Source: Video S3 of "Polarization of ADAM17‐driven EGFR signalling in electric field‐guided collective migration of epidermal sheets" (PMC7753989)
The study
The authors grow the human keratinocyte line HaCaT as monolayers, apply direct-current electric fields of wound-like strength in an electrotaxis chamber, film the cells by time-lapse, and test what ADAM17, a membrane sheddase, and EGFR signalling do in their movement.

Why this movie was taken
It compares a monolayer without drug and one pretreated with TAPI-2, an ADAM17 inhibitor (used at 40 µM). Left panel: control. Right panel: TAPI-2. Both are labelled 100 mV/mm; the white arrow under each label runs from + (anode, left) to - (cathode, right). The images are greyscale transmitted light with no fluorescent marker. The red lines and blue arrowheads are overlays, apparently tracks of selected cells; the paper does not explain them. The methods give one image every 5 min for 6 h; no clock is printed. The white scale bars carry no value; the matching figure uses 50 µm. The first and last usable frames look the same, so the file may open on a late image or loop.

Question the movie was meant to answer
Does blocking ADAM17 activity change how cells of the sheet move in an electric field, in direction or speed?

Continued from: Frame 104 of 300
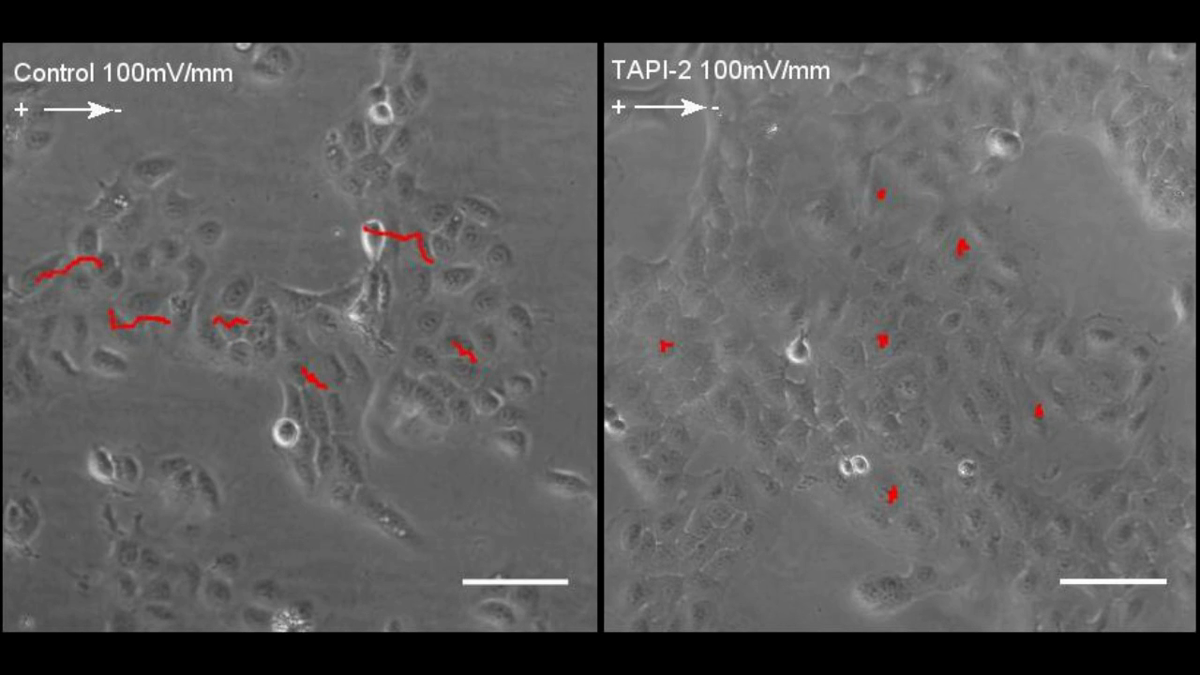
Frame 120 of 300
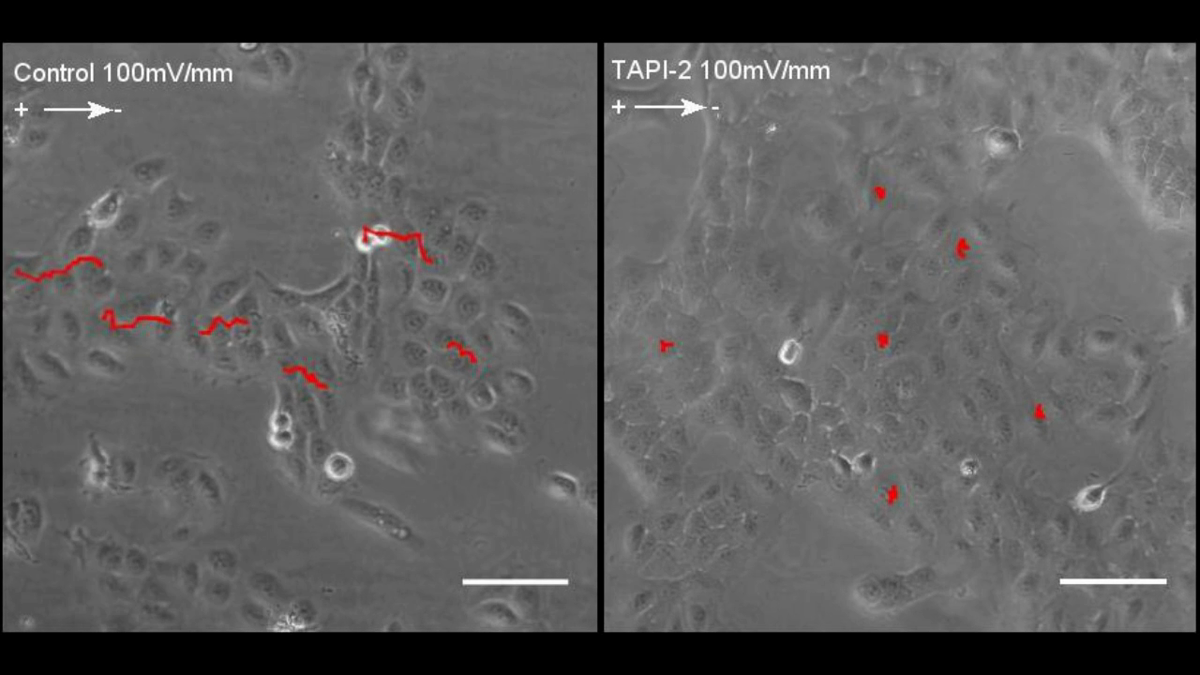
Anodal movement of the control HaCaT cells now spreads to the lagging members of the island. The lower-margin cell, which had made little net progress, gains about 9 µm anodally (50 µm bar assumed) without rounding. So unlike its early displacement, this looks like crawling, although a neighbour dividing nearby could contribute. The third cell gains about 6 µm anodally while drifting obliquely. The anode-most cell covers about 10 µm early, then stalls; the other two free movers gain only about 3 µm each.

The cell at the end of the strand track rounds fully, shifts across the field and cleaves, so its stalled anodal progress probably reflects mitosis, when adhesions needed for traction are reduced. Cells at the strand's lower edge and in the lower anode-side cluster also cleave, across the field, and another cell rounds up.

Under TAPI-2, the earlier doublet re-spreads into angular daughters, the central cell loses its tail and rounds, and a cathode-side cell draws in. The tracks still only jitter, so spreading continues without net migration.

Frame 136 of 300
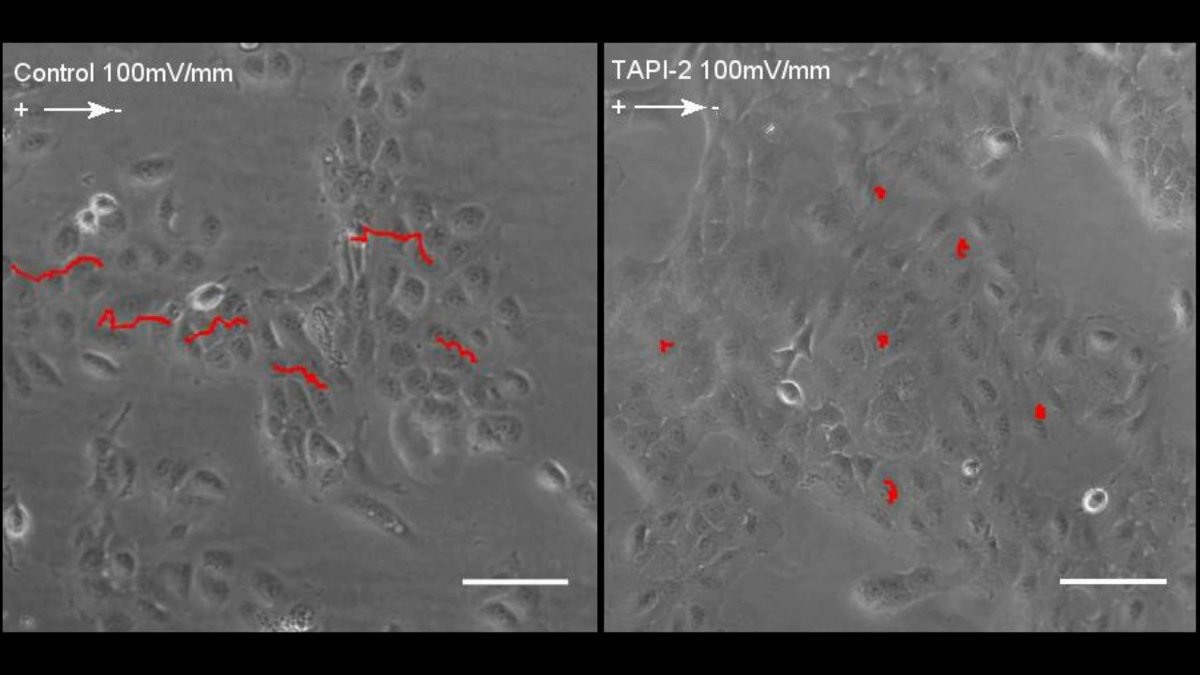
The control HaCaT cell at the strand resumes anodal movement after mitosis: its rounded pair loses brightness and flattens between drawn-out neighbours, and as it does so the track steps about 6 µm anodally (50 µm bar assumed). This fits a mitotic pause, with steering probably returning as adhesions and protrusions rebuild, though because the step begins while the daughters are still re-spreading, re-spreading itself could shift the tracked one. The third tracked cell gains about 7 µm obliquely, mostly in an early burst; the lower-margin and cathode-side cells gain about 5-6 µm each. The two anode-most cells, earlier the leaders, add only about 1-3 µm, so the bursts remain unsynchronised.

The rounded control cell at the strand's lower end divides and re-spreads, another near the anode-side edge rounds fully and then cleaves, and a cell beside the third track suddenly rounds up.

Under TAPI-2, the central rounded cell cleaves and its daughters send out pointed protrusions, while the cell below rounds up and a cathode-side cell loses its tail. One lower track shifts slightly, mostly across the field; the others barely change. Protrusions therefore form without becoming sustained, field-directed travel.

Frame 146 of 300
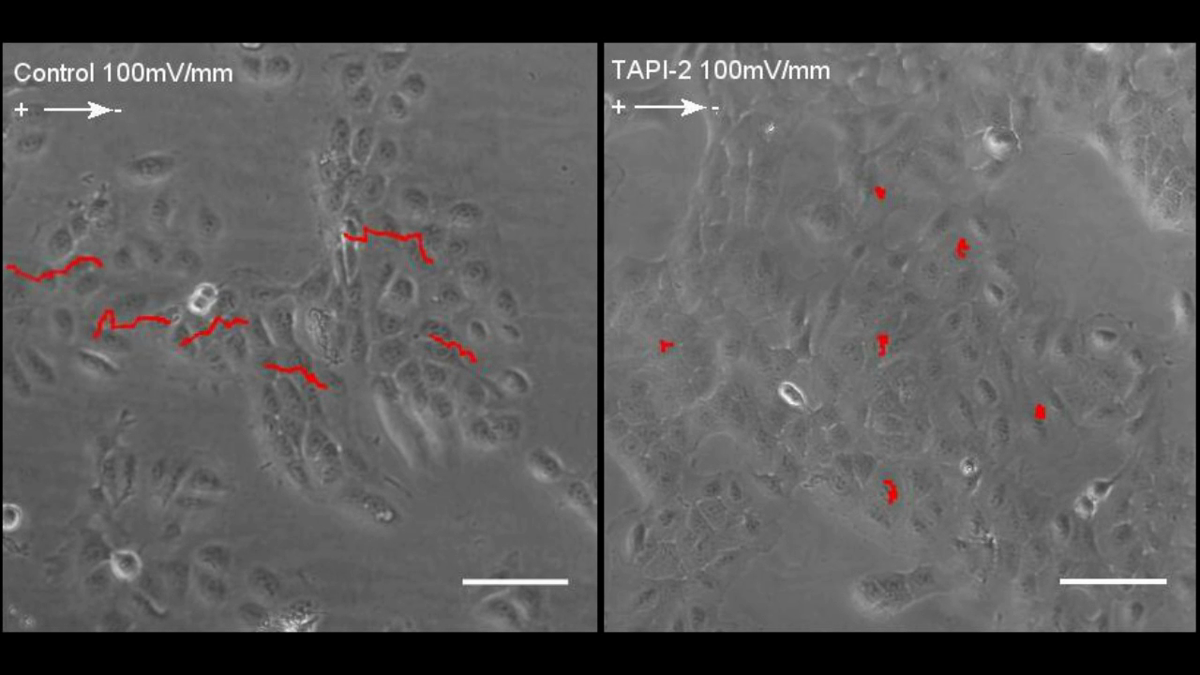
All six tracked control HaCaT cells end this interval farther toward the anode, each by about 2-5 µm (50 µm bar assumed), the lower-margin cell most. All six also gained in the interval before, and cells in such different neighbourhoods agreeing in direction is better explained by the shared field than by local crowding, though the steps are small and fall at different moments. The second cell moves farther across the field than along it, so it is motile but still poorly steered.

The rounded control cell beside the third track becomes spherical and then cleaves, while that tracked cell gains only about 2 µm. The bright pair near the anode-side edge flattens into granular, irregular daughters, and a cell in the lower anode-side cluster rounds up.

Under TAPI-2, the rounded cathode-side cell cleaves and its daughters soon turn angular; the pointed central daughters flatten into the sheet, and the rounded cell below elongates without a clear furrow, perhaps in anaphase. One central track lengthens by about 3 µm across the field; the others stay put. Residual movement thus lacks anodal bias.

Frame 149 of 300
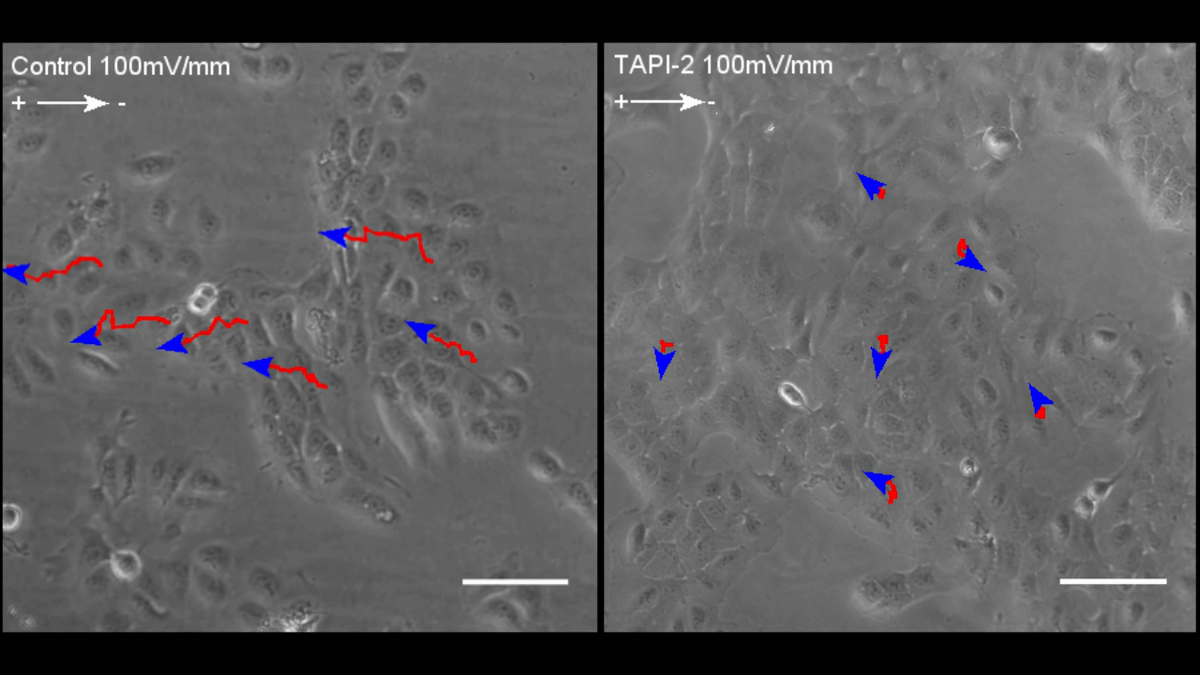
The HaCaT cells have hardly changed: the control doublet remains in cytokinesis, and the new arrowheads only mark headings. Measured along the tracks, the six control cells finish about 23-45 µm from their starts (50 µm bar assumed), all toward the anode despite mitotic pauses and detours. The movement is not confined to the chosen cells, because a typical patch of the control sheet, tracked or not, has shifted at least 13 µm anodally.

The TAPI-2 cells finish within about 10 µm, with headings that scatter anodally, cathodally and across the field. A typical patch of the treated sheet has shifted only about 2 µm, yet that small shift is anodal, so a faint residual bias probably survives. With so little travel the individual headings may be mostly jitter. The drug-treated sheet thus loses translocation most clearly, and its steering is hard to judge separately. Reduced ligand shedding and EGFR-driven protrusion would fit, since division and spreading persist, but denser packing and other metalloproteinase targets remain alternatives, and no field-free control is shown here.

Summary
HaCaT keratinocytes normally crawl by coupling actin protrusion to adhesion while staying joined to neighbours; an electric field can bias where they protrude. Frames 3-149 hold 74 distinct images, each shown about twice, which at 5 min per image is 6 h. Control cells advanced slowly at first, by about 6 µm anodally on average in the first 1.7 h (frames 3-42; 50 µm bar assumed), when many rounded and divided. Drift then quickened to about 6 µm/h, clearest first in the two anode-most tracked cells (frames 52-86), and reached the laggards by about 4-5 h (frames 104-120). Each cell moved in bursts, and all six finished about 23-45 µm toward the anode. The untracked sheet went the same way, a typical patch by at least 13 µm. TAPI-2 cells rounded, mostly cleaved and re-spread, yet tracked cells stayed within about 10 µm and a typical patch shifted about 2 µm. Their adhesion and contractile machinery therefore worked without producing sustained travel, as weaker ligand shedding and EGFR-driven protrusion could explain. The rest of the file only holds the last image and ends on a blank frame.

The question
Largely yes for this pair of sheets. TAPI-2 cells moved much less: the contrast builds from frame 68, is plain by frame 120 and is largest at frame 149. Net displacement over 6 h is roughly 4-8 µm/h in controls and under 2 µm/h with the drug. All six control cells end anodally, whereas TAPI-2 headings scatter; a small anodal shift of the treated sheet remains, so steering may be weakened rather than abolished. This movie has no field-free control, but in the paper's Movie 1 HaCaT cells without a field leave wandering tracks that span about 10-20 µm, longer than most TAPI-2 tracks here. The drug therefore seems to reduce crawling itself, not only its direction. TAPI-2 hits other metalloproteinases, so this movie alone does not pin the effect on ADAM17, but in Movie 4 siRNA against ADAM17 likewise leaves short, scattered tracks. In other work TAPI-2 and ADAM17 siRNA both slowed keratinocytes under hypoxia (PMC8568513). The treated sheet is denser from the start and only six cells per condition were tracked, so matched density is still needed.

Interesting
First, control cells go to the anode. Two other studies report the same for HaCaT cells (PMC10365154, PMC11763975), whereas another study's human keratinocytes go to the cathode (PMC10349865). HaCaT cells may therefore read the field differently, perhaps through another distribution of receptors; the direction is clear, the cause is not. Reverse the field, and run primary cells alongside in the same chamber.

Second, division seems to interrupt migration. Two tracked control cells divide. The lower-margin cell rounds by frame 26, cleaves at frame 38 and gains little anodally until about frame 104, then travels some 17 µm. The strand cell rounds at about frame 104, cleaves by frame 120 and moves anodally again as its daughters re-spread (frames 130-136). Polarity may be rebuilt after mitosis. Confidence is moderate, from two cells with very different delays; track many mitotic cells with a histone marker and a Rac reporter.

Third, bright rounded TAPI-2 cells fall from about 13 at frame 3 to about 3-5 from frame 72 on, while controls stay near 6-14. Cells already in G2 could finish while fewer new ones enter, or medium change may have loosely synchronised them. The drop is real, but its cause is a guess, and not every bright cell is mitotic. Count mitoses with a FUCCI reporter, with and without field, drug and added HB-EGF, at matched density.

